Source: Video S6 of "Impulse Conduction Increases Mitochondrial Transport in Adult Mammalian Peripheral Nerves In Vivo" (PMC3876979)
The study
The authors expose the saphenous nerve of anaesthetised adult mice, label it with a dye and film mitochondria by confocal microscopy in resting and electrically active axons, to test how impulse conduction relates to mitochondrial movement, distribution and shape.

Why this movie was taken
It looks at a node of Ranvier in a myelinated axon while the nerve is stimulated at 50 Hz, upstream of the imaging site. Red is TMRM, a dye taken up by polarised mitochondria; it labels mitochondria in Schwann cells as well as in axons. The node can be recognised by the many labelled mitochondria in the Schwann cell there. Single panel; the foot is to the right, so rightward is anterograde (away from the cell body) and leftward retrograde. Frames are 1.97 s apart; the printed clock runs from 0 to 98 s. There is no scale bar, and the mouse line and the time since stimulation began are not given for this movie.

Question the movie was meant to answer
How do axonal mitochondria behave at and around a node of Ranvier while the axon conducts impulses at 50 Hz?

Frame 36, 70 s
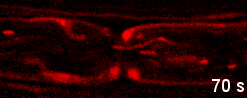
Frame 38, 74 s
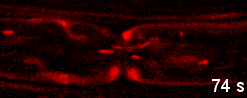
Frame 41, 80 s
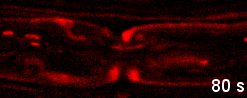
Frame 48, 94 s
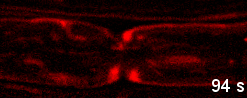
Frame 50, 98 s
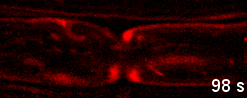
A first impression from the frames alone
The second retrograde traveller may be a docked resident that undocked, not a new arrival. Seen: a short mitochondrion or spot lies beside the distal tip in many frames from 14 s to 66 s. At 70 s it is no longer clear there. At 72 s a short profile lies slightly closer to the node at nearly the same lateral level, and at 74 s the follower is at the node's distal side. The short resident is not seen again at its site in the later frames shown, although its neighbouring tip stays visible until about 88 s. The notes instead link the follower to a profile farther distally at 70 s. That profile lies close to another resident spot that is visible before and after, and the link needs a jump of nearly five lengths. Inference: a mitochondrion docked for about a minute may have switched to dynein-driven transport during firing. Watching a single organelle mobilise would bear directly on whether activity changes docking, although this movie cannot tie the switch to firing.

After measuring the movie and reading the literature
The second traveller was probably a new arrival
A mitochondrion that seemed to let go of its parking place and travel toward the cell body near a node is better explained as one already moving in from further along the axon, because the parked one had dimmed before the traveller appeared and a matching object lay further out one frame earlier.

Did a mitochondrion parked beside a bright tip distal to the node let go and become the second retrograde traveller? That would be a direct view of recruitment, which the source paper proposes but says it did not see. The test that would settle it, a marked organelle followed faster and in several planes, cannot be run on this movie.

The parked profile is real. It is bright in 17 of 50 frames and in 0 of 16 after frame 34, while the neighbouring tip stays bright to frame 45. It was not continuous: it went dark for frames 21-28 and 30-32 and returned, so dimming at this site does not prove departure. It was also already dim at 68 s, not first lost at 70 s.

Whether the site is empty afterwards is unclear. An average of the later frames shows a dim streak with contrast like the earlier dim frames (29.0 against 32.3, p=0.18). In single frames the streak stands out in only 7 of 16, and the final dark run is twice the longest earlier one. A departure unrelated to the traveller is therefore quite possible.

The traveller has a better origin. At frame 36 an elongated object lies at (232,66), apart from the small resident spot at (231,60-61). Next comes a short object of the same length at (184,71), then (135,57), then passage beyond the node toward the left edge by frame 41. The jump the first reader doubted is 48 px; the next, which both accounts accept, is 49 px. One step earlier the object would have been outside the field. Bright transients are rare: in a stricter search of all 50 frames, the only travelling ones are this follower and its leader, in frames 34-41. Undocking instead needs the resident hidden for two frames and the distal object vanishing at the same moment.

Against this, size and brightness do not separate the candidates, the distal position is a single frame, and a swap or a distal excursion with reversal cannot be excluded. The steps are fast, about 3.8 µm/s if profile width equals 0.5 µm (inferred scale), against a published 50 Hz mean of 0.7 µm/s; either account needs that speed.

Kymographs of 8 strips in three other movies gave no clear undocking case, but the search was not exhaustive; in the sham movie some bands end abruptly with no outgoing track. Sites also go dark and return there (7 of 118).

What is seen is one retrograde passage in one axon. Its link to firing, motor or docking is untested. Switching between stationary and moving states is known from zebrafish axons, and retrograde passage through mouse nodes has been measured. I put new arrival at about 85%, undocking of the resident by either route at about 10%.

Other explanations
1. Resident undocked after 66 s and became the follower directly: about 7%. For: similar length and brightness; never bright again in 16 of 16 frames; near the follower's path. Against: it must be dim or hidden in frames 35 and 36, cover 17 px in three intervals and then 49 px in one; the frame 36 object must vanish at the same time.
2. Resident left distally (201 at frame 34 to 232 at frame 36), then reversed to become the follower: about 5%. It fits the object count but needs an unseen frame and a reversal into the fastest motion in the movie.
3. The frame 36 object left and another entered at x 184: about 3%. Rare transients argue against it; 1.97 s sampling cannot exclude it.
4. Separate question, the resident's fate: focal change 55%, departure unrelated to the follower 35%, dye dimming 10%. Returns after dark runs argue against permanent bleaching, though mean image intensity falls from 43 to 36.
5. Registration or splicing artefact: not supported in the main movie (drift at most about 1 px, even frame differences). Blocky square gaps in the S5 kymograph look like compression; I did not test whether compression affects the resident's on-off steps here.

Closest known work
PMC3876979 (source, opened, passages): nearest. Same movie; proposes recruitment of static mitochondria from population data and says the moment was not seen. The finding would have been that observation; the pixels do not support it, so nothing is left as new.
PMC11544082 (opened, passages): in vivo mouse sciatic motor axons; retrograde mitochondria are about 23-24% slower in the nodal constriction, without more retrograde pausing. Same: mitochondria crossing a peripheral node. Differs: motor axons, Mito.CFP; no undocking event in the passages read.
PMC6579510 (opened, passages): zebrafish sensory axons, 3D orbital tracking of photo-activated mitochondria; stationary, slow and fast states with transitions after pauses of seconds. Same: stop-to-go switching, already known. Differs: species, 3D tracking, no nerve stimulation in the passages read.
PMC7896009 (opened, passages): zebrafish terminals; photoconverted residents leave within hours. Same: residents mobilise. Differs: population turnover in terminals.
PMC4930613 (abstract opening only, not opened): activity-induced anchoring through syntaphilin and DISC1.

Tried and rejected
Tip as focus reference: before frame 35 tip and site are only loosely linked (both bright 10, tip only 9, site only 7, neither 8), so the tip cannot tell focus loss from departure. Streak as proof of occupancy: visible in averages, not in most single frames. Size matching: too alike. Main kymograph by band maximum: dominated by fixed structures. Blink counts elsewhere: first run failed on grayscale frames, rerun worked but traffic confounds stimulated movies. Kymographs of 8 strips in 3 movies: no clear case, not exhaustive. Incidental: the short follower passes the longer leader just proximal to the node (frames 38-40) while the leader slows; one event, not pursued.

